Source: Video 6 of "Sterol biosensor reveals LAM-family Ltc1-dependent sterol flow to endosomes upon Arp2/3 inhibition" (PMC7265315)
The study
The authors express a genetically encoded probe for sterol-rich membranes in living Schizosaccharomyces pombe and ask how sterols are distributed and moved between membranes, using mutants and drugs.

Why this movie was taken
It probably shows cells lacking ltc1, which encodes a LAM-family protein with a predicted sterol-binding domain, during vegetative growth without drug. The cells express mCherry-D4H, which binds sterol-rich membranes. Spinning-disk confocal time-lapse, one panel, apparently inverted greyscale (darker means more probe). Playback is stated as 1,200-fold. The clock is in min:sec, starts at 04:00 and reads 00:00 in the last frame, so it probably wraps at the hour. If this is Video 6, time counts from placing cells on the agarose pad. Spatial scale is not given.

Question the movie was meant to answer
Where in the cell is the sterol probe, and does its distribution change over time?

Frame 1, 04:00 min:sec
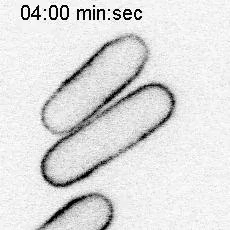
These rod-shaped fission yeast grow at their ends and divide across the middle, and the plasma membrane holds much of their ergosterol. mCherry-D4H is made in the cytosol, so it reports sterol accessible on the membrane's inner leaflet. Sterol reaches this membrane by vesicle traffic and by lipid-transfer proteins working where the ER lies close against it. LAM-family proteins such as Ltc1 are thought to carry sterol from the plasma membrane back toward internal membranes, as their budding-yeast relatives do [PMC7760575]. In wild-type fission yeast, the dye filipin marks sterol-rich zones at growing ends and the division site [PMC3467458], and D4H has been seen at the cell periphery and in some internal puncta [PMC10578601]. If these cells lack ltc1, the movie asks whether sterol stays at the surface and whether its pattern there shifts.

At present, nearly all detectable probe sits on the plasma membrane: each cell has a sharp rim around a pale interior without obvious internal puncta. The sterol-rich domains are not simply polar. The upper cell binds about twice as much probe along its sides as at its ends, whereas the middle cell labels both poles strongly and also has side patches separated by paler stretches. The partly visible third cell is also strong along one flank. Cells in one field thus differ, so this pattern alone cannot establish the genotype. No cell shows a septum, but with no nuclear marker that does not separate interphase from mitosis.

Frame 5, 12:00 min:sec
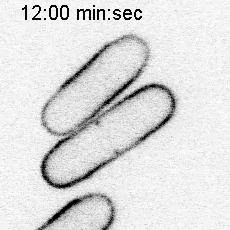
The middle cell is entering cytokinesis. Its plasma membrane has begun to fold inward at two opposite points halfway along its length, as expected of a ring-shaped furrow seen in optical section. The first hint appears near 08:00 on the side facing its neighbour, and by 12:00 both sides carry short, probe-labelled spurs. In fission yeast, an actomyosin ring guides this ingression while enzymes in the membrane build septum wall behind it, and vesicles supply new membrane. The ring is not labelled here, so its action is inferred. In wild-type cells, septum and furrow begin to grow inward during early anaphase B, before the spindle breaks down [PMC5993333], so this cell was probably already in mitosis when filming began, although its chromosomes are not marked.

The new membrane carries sterol accessible to the probe, but the spurs are still weaker than the strongly labelled poles. The furrow starts within the paler side stretches, so strong prior enrichment there was not needed. The upper cell keeps its side domains and pale ends, so its uneven pattern is stable over eight minutes.

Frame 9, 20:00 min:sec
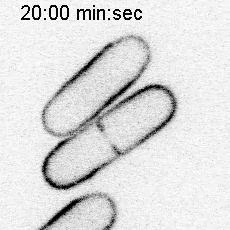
The middle cell is driving its division furrow inward from both sides at a fairly steady pace, and by 20:00 the two arms together span roughly half the cell's width. That is in line with fission yeast generally, where ring constriction and septum building take about half an hour, because new wall must be laid down against turgor pressure. A faint line now joins the two arms, but the cell is probably not yet sealed: it could be furrow membrane just above and below this optical section.

The arms bind more probe than at 12:00 and now outshine the adjoining sides, so accessible sterol extends along the membrane as it advances. Part of this gain may come from two membranes lying back to back, too close to resolve, so true enrichment is not proven. The poles stay strongly labelled and no internal puncta appear, which gives no sign that the poles are being drained to supply the furrow; vesicle delivery and local lipid transfer are likelier sources. The upper cell keeps its side domains.

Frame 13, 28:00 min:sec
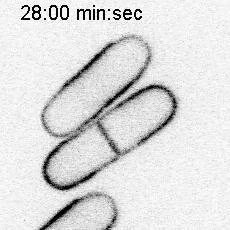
The middle cell has now probably closed its division furrow, separating the two daughters' cytoplasm with a double plasma membrane around new septum wall. The two arms still flank a weaker centre at 22:00, but by 24:00 the probe forms a continuous line, which then strengthens and evens out by 28:00. Complete closure above and below this plane is not proven. From the first hint near 08:00, crossing took roughly 16 minutes, faster than the half hour I cited, although early ingression may have been missed and temperature is unknown.

The later strengthening suggests that accessible sterol keeps arriving after the membrane has spanned the cell, though tighter stacking of two unresolved membranes could contribute. The side membrane next to the septum stays pale, so the septum's signal does not visibly spread outward. The septum remains flat, with no sign of daughter separation. Both old poles and the upper cell's side domains persist, and no clear internal puncta appear.

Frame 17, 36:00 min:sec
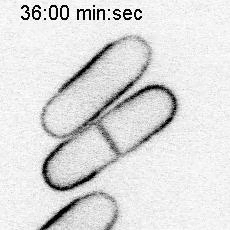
The middle cell has stopped furrowing and is probably maturing its septum: the two daughters stay joined, with a flat partition and no rounding of new ends. In fission yeast generally, secondary septum wall is laid down on both sides of the primary septum before enzymes digest the primary layer and release the daughters. The septum's probe line widens by about 15% between 28:00 and 36:00. Its peak dips slightly only at 36:00, while the signal summed across its width holds or rises a little. Thickening wall that pushes the two membranes apart would do this without any sterol loss, although a small focus shift could add to the width.

The upper cell's pattern is sharpening. Its flank facing away from the middle cell now binds about 10% more probe than at 28:00, and more than at the start, while the end farther along that flank has been getting paler since early in the movie. The middle cell's poles have also gained since the start, and the side membrane beside the septum remains pale. Bleaching or a change in overall signal would move strong and weak regions the same way, so sterol is probably accumulating in domains that were already rich, and does not simply even out along the membrane. No internal puncta appear.

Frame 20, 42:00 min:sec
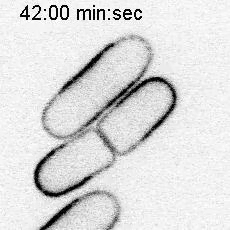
The middle cell's daughters are separating abruptly. They stay aligned across a flat septum through 40:00, but by 42:00 the wall has given way around its edge, most widely on the side away from the upper cell. The daughter lying along the upper cell has tilted about 7° toward it, and the other daughter has jumped outward toward the third cell by about an eighth of its own length. The corners beside the septum have rounded. In fission yeast generally, the glucanase Agn1 erodes the wall around the septum, then turgor and the glucanase Eng1 finish dissolving the primary septum [PMC8471060]. These enzymes and forces are not visible here, but a one-sided snap within two minutes fits wall yielding under pressure. A shorter flat contact persists, so separation may be incomplete.

The newly rounded corners bind little probe, while the old poles stay strong, so accessible sterol is not yet enriched across the new ends. The remaining contact carries roughly the label of two such membranes lying together. Just before the break, the septum's probe line regained its peak strength yet stayed broad, so wall thickening remains a good explanation for its widening, with no sign of sterol loss. The upper cell's flank domain continues to strengthen, without internal puncta.

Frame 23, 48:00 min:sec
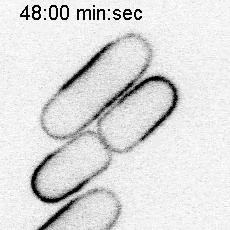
The daughters are finishing separation more slowly after the initial snap. Both new ends round from flat faces into domes by 48:00, leaving a shorter contact, as the daughter nearer the third cell slides outward while the one along the upper cell keeps its tilt. Turgor probably pushes out each new end as the remaining septal wall yields, although the ends still touch and may retain a wall link.

As the faces part, the strong septum line gives way to fainter membranes, with label at or below that of the neighbouring sides. Each free new end binds about half of what the closed septum did, as expected if the septum was mostly two ordinary membranes stacked together, so it needs no special sterol enrichment. Some sterol may also have been removed or diluted as the ends reshaped.

The old poles stay strongly labelled, so each daughter inherits a clear sterol asymmetry. Fission yeast usually resume growth at the old end, but label need not mark growth: the upper cell has lengthened by about 4% since the start, yet its ends remain pale. Its side domains persist, without clear internal puncta.

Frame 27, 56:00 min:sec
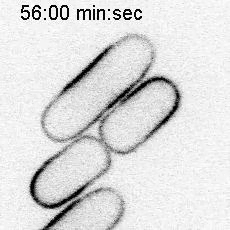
The daughter nearer the third cell is probably growing again, at its old end. That end advances from 48:00 while the new end stays in place against its sister, so the cell lengthens by about 6% by 56:00. The other daughter changes little in length. Their domed new ends still touch along a short stretch, and a small widening of the gap beside the upper cell shows that they are still easing apart.

Sterol is shifting in the opposite sense to the inherited pattern. The free sides of both new ends bind gradually more probe from 50:00 onward, by roughly a quarter to a third. The cap of the advancing old end loses label steadily, and the other old end weakens by 56:00, while the strongest flanks stay rich. The outer flank of the daughter along the upper cell, cut off sharply at 48:00, now tapers toward its new end. Accessible sterol may be spreading along the membrane from the old-pole domain, or vesicles and lipid transfer may be supplying the new ends. Fresh sterol-poor membrane added at a growing tip could dilute the old cap. A slight focus change could soften a boundary, but would not easily raise one end while lowering the other.

The new ends remain weaker than the old poles, so the asymmetry persists, but its edges can move within minutes. The upper cell's side domains remain well defined, and no clear internal puncta appear.

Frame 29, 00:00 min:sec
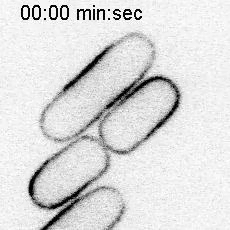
The daughter nearer the third cell continues to extend slightly outward at its old end while its new end stays against its sister, so this looks like tip growth more than sliding apart. The two domed new ends still touch over a short stretch. The upper cell is also growing: it has lengthened by about 8% since 04:00, with its fastest gain in the last quarter of the hour, and both of its ends remain pale.

The extending daughter's old-pole label keeps falling. The cap now binds about a fifth to a quarter less probe than at 48:00, and one shoulder has weakened too, leaving stronger stretches on the flanks. This continues a decline of several frames, although the last step may include fluctuation. The new ends have not lost the label they gained, and the sister's new end has gained a little more. The old-to-new asymmetry is therefore narrowing slowly but has not gone.

Across the hour, accessible sterol stays on the plasma membrane in uneven domains, without clear internal puncta, even through division. The ends that advance are, or become, the paler ones, while flanks stay rich. This surface retention is compatible with impaired retrieval without Ltc1, but growing cells that receive no drug could also keep their sterol at the surface, so it is not specific evidence for that defect.

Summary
Fission yeast receive plasma-membrane sterol by vesicle traffic and lipid-transfer proteins, and LAM-family proteins such as Ltc1 are thought to return some inward. mCherry-D4H reports accessible sterol on the membrane's inner leaflet.

From 04:00, the upper cell had sterol-rich flanks and pale ends. The middle cell had strong poles and a paler middle, where a furrow appeared at about 08:00. Probe-labelled arms reached half the cell's width by 20:00 and formed a continuous line by 24:00, so the septum probably closed then. The line slowly widened without losing total label, as expected if septum wall thickened between two membranes. The daughters stayed joined until a one-sided break between 40:00 and 42:00, when one tilted toward the upper cell and the other jumped outward. Their new ends became domes by 48:00, each with about half the label of the closed septum. From 48:00 the daughter nearer the third cell lengthened at its old end, whose cap lost about a fifth to a quarter of its label by 00:00, while both new ends gained. The upper cell lengthened by about 8% over the hour, and the third cell's visible pale tip also advanced.

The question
Nearly all detectable probe stays on the plasma membrane, without clear internal puncta, from 04:00 to 00:00. Within this optical plane, location is clear. The distribution does change, slowly. Until about 44:00 the rich domains become richer: the upper cell's free flank gains at least 20% and the middle cell's poles gain too, while the upper cell's ends fade by the close. Label joins the ingrowing septum, then after separation old caps fade and new ends gain.

Among the paper's captions and movies, only the two ltc1-deletion, single-marker movies remain unmatched, so these cells probably lack ltc1. The other candidate movie shows internal puncta and growth that nearly stalls, which would suit CK-666. This one, with division and quickening growth, is therefore more likely the untreated mutant, but that is not proven. In wild-type cells given CK-666, the probe leaves the surface for large puncta within about 40 min, which never happens here. In the untreated wild-type movie, cells also bind slightly more probe along their sides than at their ends, about 1.2-fold against roughly 2-fold in the upper cell here. Side enrichment is thus not unique to these cells. It may be stronger without Ltc1, but one field of each cannot show that.

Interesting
1. Advancing ends are, or become, pale: both ends of the upper cell, the third cell's tip, and the old end of one daughter, which fades as it extends. In the untreated wild-type movie, a strongly labelled end also fades as its cell grows. Growing ends may add sterol-poor membrane or lose sterol rapidly. I am confident of growth, less of the cause; wall pulse-labelling and a growth-zone marker with D4H would test it.

2. Flank domains keep sharp edges for tens of minutes and grow stronger, while one daughter's edge softens between 48:00 and 56:00. Limited lateral exchange, or balanced local delivery and removal, could maintain them. I am confident of persistence, unsure of mechanism. Photobleaching half a domain, with ER–membrane contacts marked, would compare exchange along the membrane with supply from inside.

3. Daughters inherit labelled old ends and pale new ends, and the difference starts to narrow within 20 minutes of separation. It could mark membrane age or bias later growth, but any function is a guess. Following daughters through their next cycle with polarity markers, with and without Ltc1, would test it.

